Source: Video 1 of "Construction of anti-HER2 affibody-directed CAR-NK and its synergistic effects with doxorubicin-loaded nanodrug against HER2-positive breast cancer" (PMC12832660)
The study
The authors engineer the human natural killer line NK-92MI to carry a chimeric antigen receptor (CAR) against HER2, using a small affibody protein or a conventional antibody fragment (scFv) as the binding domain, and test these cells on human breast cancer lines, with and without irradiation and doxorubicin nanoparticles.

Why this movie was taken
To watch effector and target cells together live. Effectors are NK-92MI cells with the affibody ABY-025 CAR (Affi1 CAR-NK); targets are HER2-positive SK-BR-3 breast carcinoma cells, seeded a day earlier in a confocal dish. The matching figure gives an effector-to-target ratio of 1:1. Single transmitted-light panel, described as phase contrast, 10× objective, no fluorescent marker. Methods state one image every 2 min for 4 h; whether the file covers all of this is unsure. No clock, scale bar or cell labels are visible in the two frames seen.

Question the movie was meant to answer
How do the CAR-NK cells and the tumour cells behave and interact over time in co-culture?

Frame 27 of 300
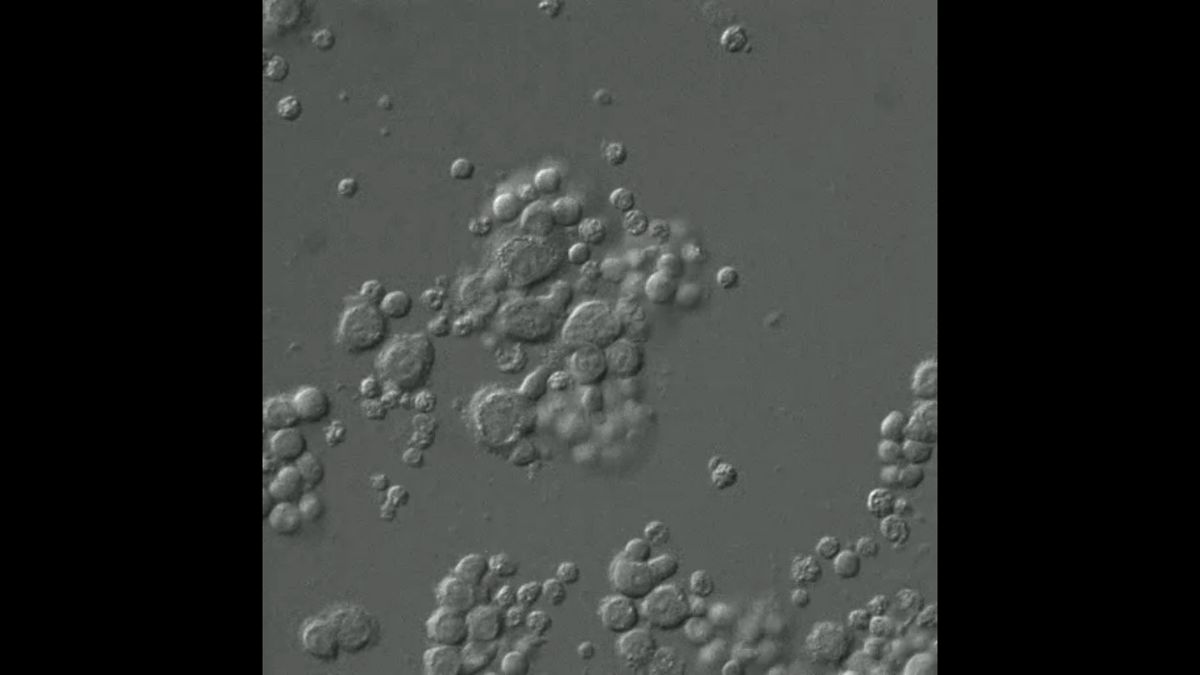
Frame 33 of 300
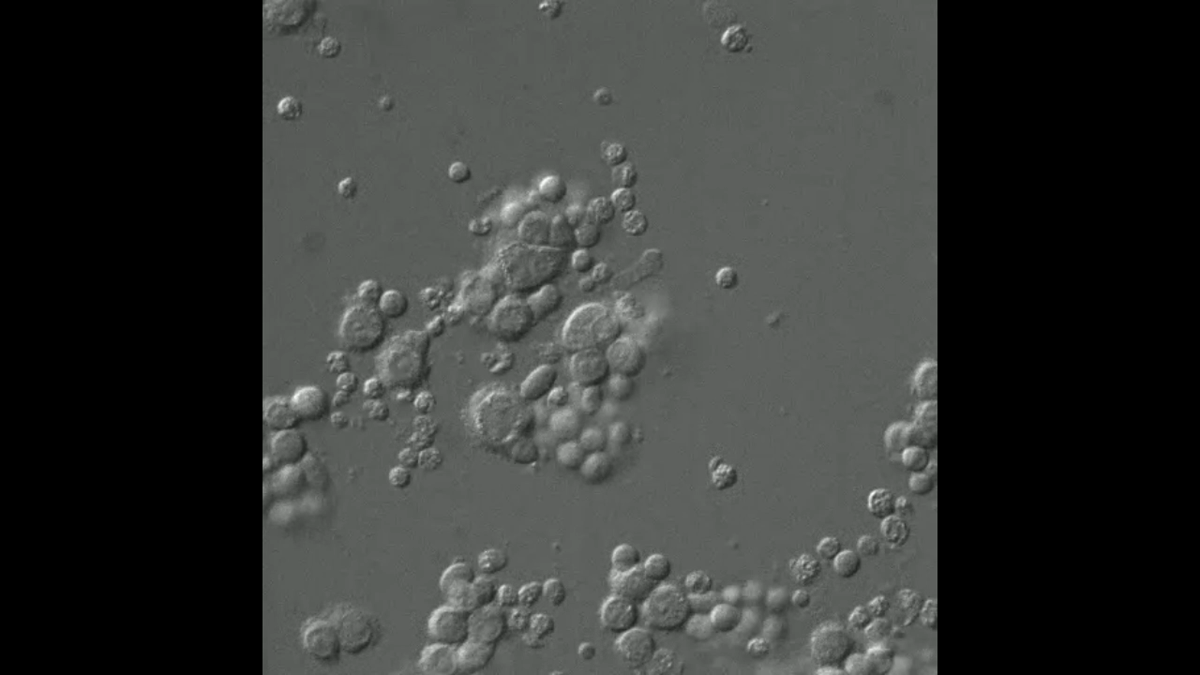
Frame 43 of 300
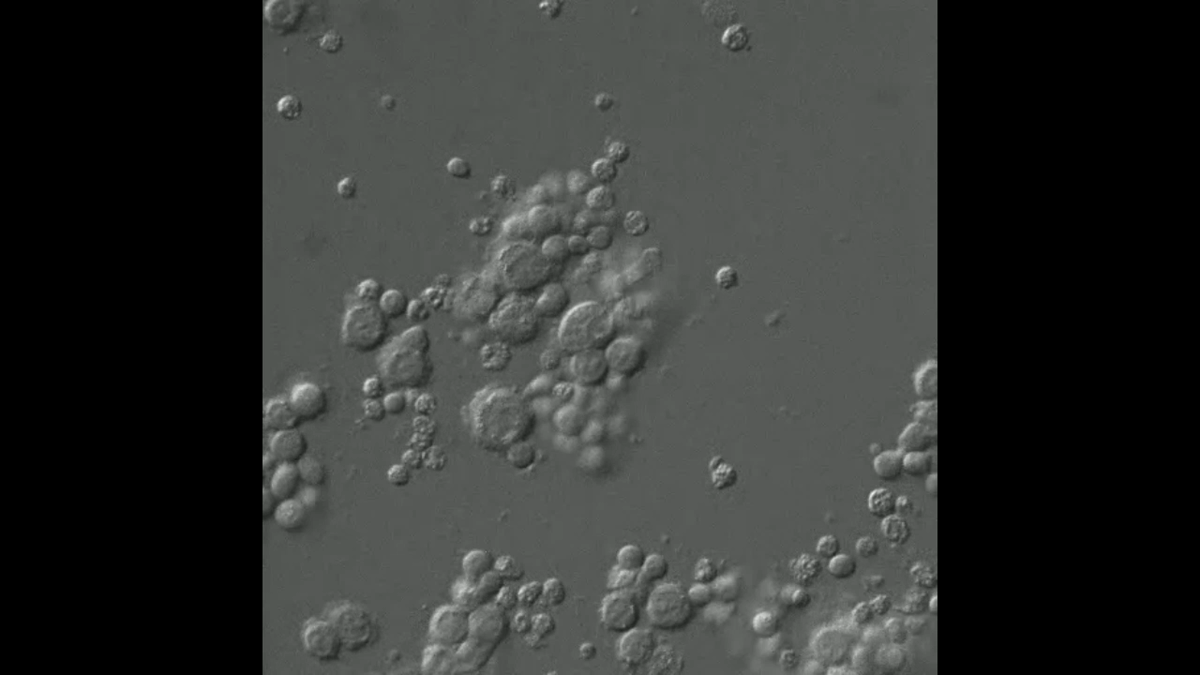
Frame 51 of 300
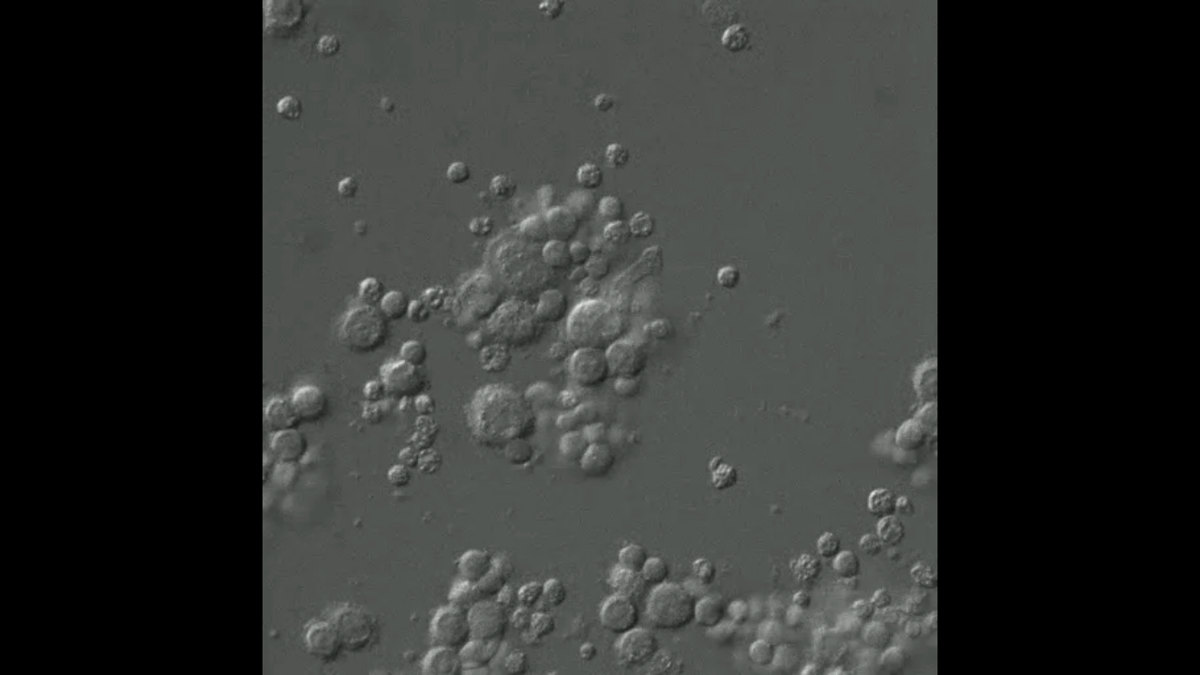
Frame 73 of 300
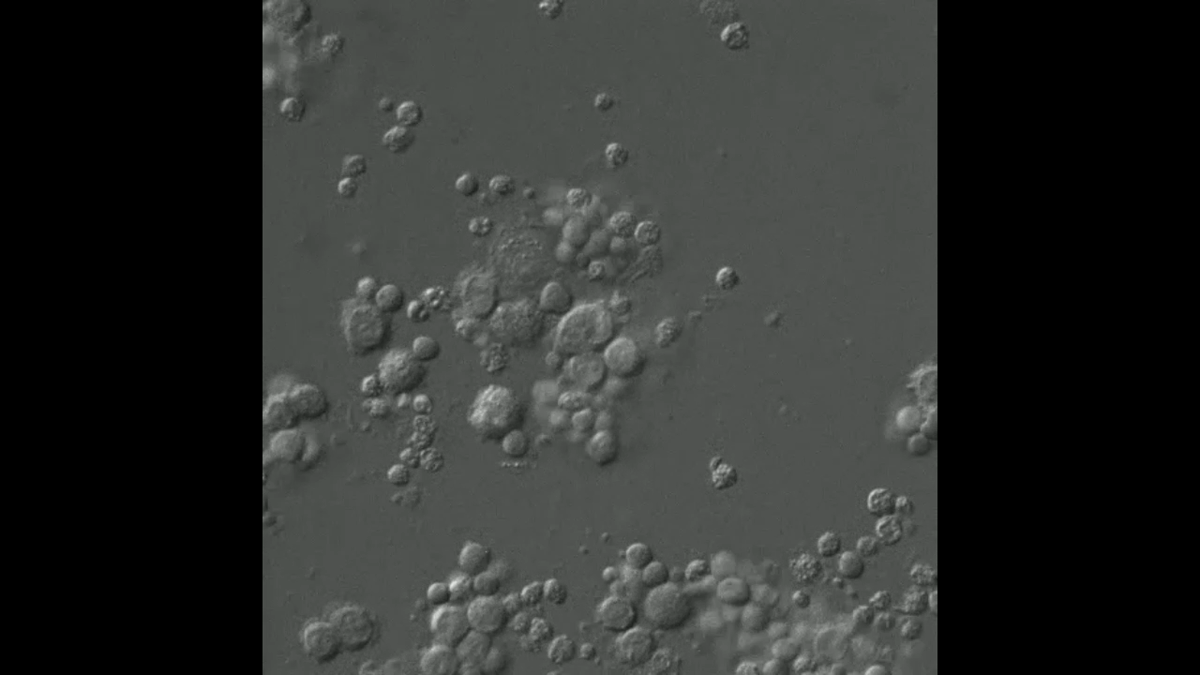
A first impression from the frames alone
Several separate tumour cells change state almost together; failures may come in bursts. Seen: between frames 43 and 52 the lower cell of the left-hand pair collapses, the uppermost cell loses relief and the ragged cell pulls in its skirt. The notes place the pre-mitotic rounding in the same few frames. Two further clusters follow: flattening of two cells plus lumping of a third around 112-130, and damage in several groups around 198-225. Inference: independent killer hits need not synchronise distant cells. A common delay after the start of co-culture, a diffusible signal, a change in medium or temperature, or an unrecorded time gap could do so. If the bursts are real, death here is not simply contact by contact. With so few events, chance clustering is possible.

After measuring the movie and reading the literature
Three tumour cells change shape within minutes
About an hour into the one available film, 3 of 14 scored tumour cells change shape within about ten minutes of each other, which is real but no more than chance and a shared start of attack could produce, and the cause could not be tested.

The tests that would decide this finding cannot be run: there is one field, with no tumour-only, CAR-negative or conditioned-medium movie and no time stamps. The one clustering test that did not pick its cells came out against a burst.

What is seen is narrower. Three of 14 scored tumour cells change shape within a few images, at about 60-70 min if images are 2 min apart. The lower cell of the left pair contracts at frames 46-48, the uppermost cell flattens from about 49, and the ragged cell pulls in its skirt at 51-54. Two are confirmed by an automatic step score; the uppermost is supported by its falling relief and by eye only. Debris in the same images stays still, so focus is not the cause. Two or more missing images would have been detected; one would not reliably be.

The supposed fourth member is a cell entering mitosis, which divides at frames 136-147. The later bursts are loose, spread over about 13 and more than 20 distinct images.

Is the cluster more than chance? With event times picked by eye, a triple this tight arises somewhere in 5-16% of simulated films for 8-12 events, and in 11-33% if events are confined to the middle of the film. For only six events it would be 2%. Scored without selecting cells, 4 of 14 exceed their own 95th percentile here, but 10% of all windows do as well, and a fuller window occurs near frame 97. That score also responds to passing killer cells, and it picks out two central cells and one isolated cell that look intact, so it is a weak test.

All three changing cells carried small killer-type cells beforehand. Yet about 10 tumour cells had such contact and only two clearly lacked it, so three changes among the contacted is expected by chance (0.55). Contact, soluble signal and CAR dependence are all untested. A common start of attack plus chance is the plainest reading.

The paper's Figure 3 arrows mark two of these cells and show both altered between 42 min and 1 h 14 min, without remark on timing. Figure 1 gives only bulk lysis. The nearest work, PMC5562680, already describes connected microwells as synchronising NK-92MI killing, over hours. What remains new is one anecdotal near-coincidence of three cells.

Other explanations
1. Soluble or neighbour-to-neighbour signal (about 10%). For: three cells about 50-80 um apart within minutes; dependence of killing on neighbouring deaths reported for NK-92MI (PMC5562680). Against: 11 of 14 scored cells show no visible change; the changes differ in kind. Untested without conditioned medium.
2. Medium, temperature or light shock (about 6%). For: brightness drops of 2.8-4.7% at frames 43, 49 and 51, and raised scores in one isolated and two central cells. Against: similar drops at f15-16, 58, 64 and 75 without a comparable visible change; isolated pair unchanged by eye. Two cells only.
3. Missing images (about 4%). Positive control: dropping one image is flagged in 81% of places, two or more in 100%. Decorrelation with the three cells masked is 0.20-0.25 at f48-52 and peaks at 0.28 at f54, the highest of frames 39-90 and near a one-image gap (median 0.29), below the smallest two-image gap (0.305). So two or more missing images are unlikely; one is not excluded, but would add only about 2 min.
4. Focus or contrast artefact (about 1%): debris steps 0.02-0.06, lasting changes of opposite sign.
5. Effectors switching on together after about an hour (about 4%): not separable here.

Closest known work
Nearest, PMC5562680 (opened, passages): NK-92MI with MCF7 cells; connecting microwells said to 'synchronize' cytotoxicity, with killing related to neighbouring deaths; first lysis at about 391-502 min. Same effector line and a breast target; differs in no CAR or HER2 target, microwells, hours not minutes. Left as new here: only one anecdotal minute-scale near-coincidence of 3 cells in one CAR-NK field.
PMC7386628 (opened, passages): simulations in which multiple hits give delayed, burst-like CTL killing without an added signal; differs in T cells, hours.
PMC8410835 (opened, passages): CTL additive cytotoxicity over several contacts; no cross-cell synchrony in the passages read.
PMC5216932, PMC1828617 (search openings only): NK killing kinetics and serial killing.

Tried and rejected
My first draft leaned on contact dependence and on an unchanged isolated pair: the contact count (3 of about 10 versus 0 of 2) cannot support it, and one of the pair scored at its 98th percentile. My first draft also said no gap was found; the added control shows a single missing image would not be reliably seen.
Footprint areas failed to detect even the obvious contractions and were dropped. The step score finds the left and ragged cells but not the uppermost one, so the unselected clustering test is weak in both directions. Simulated event counts come from one unblinded reader and a window chosen afterwards.

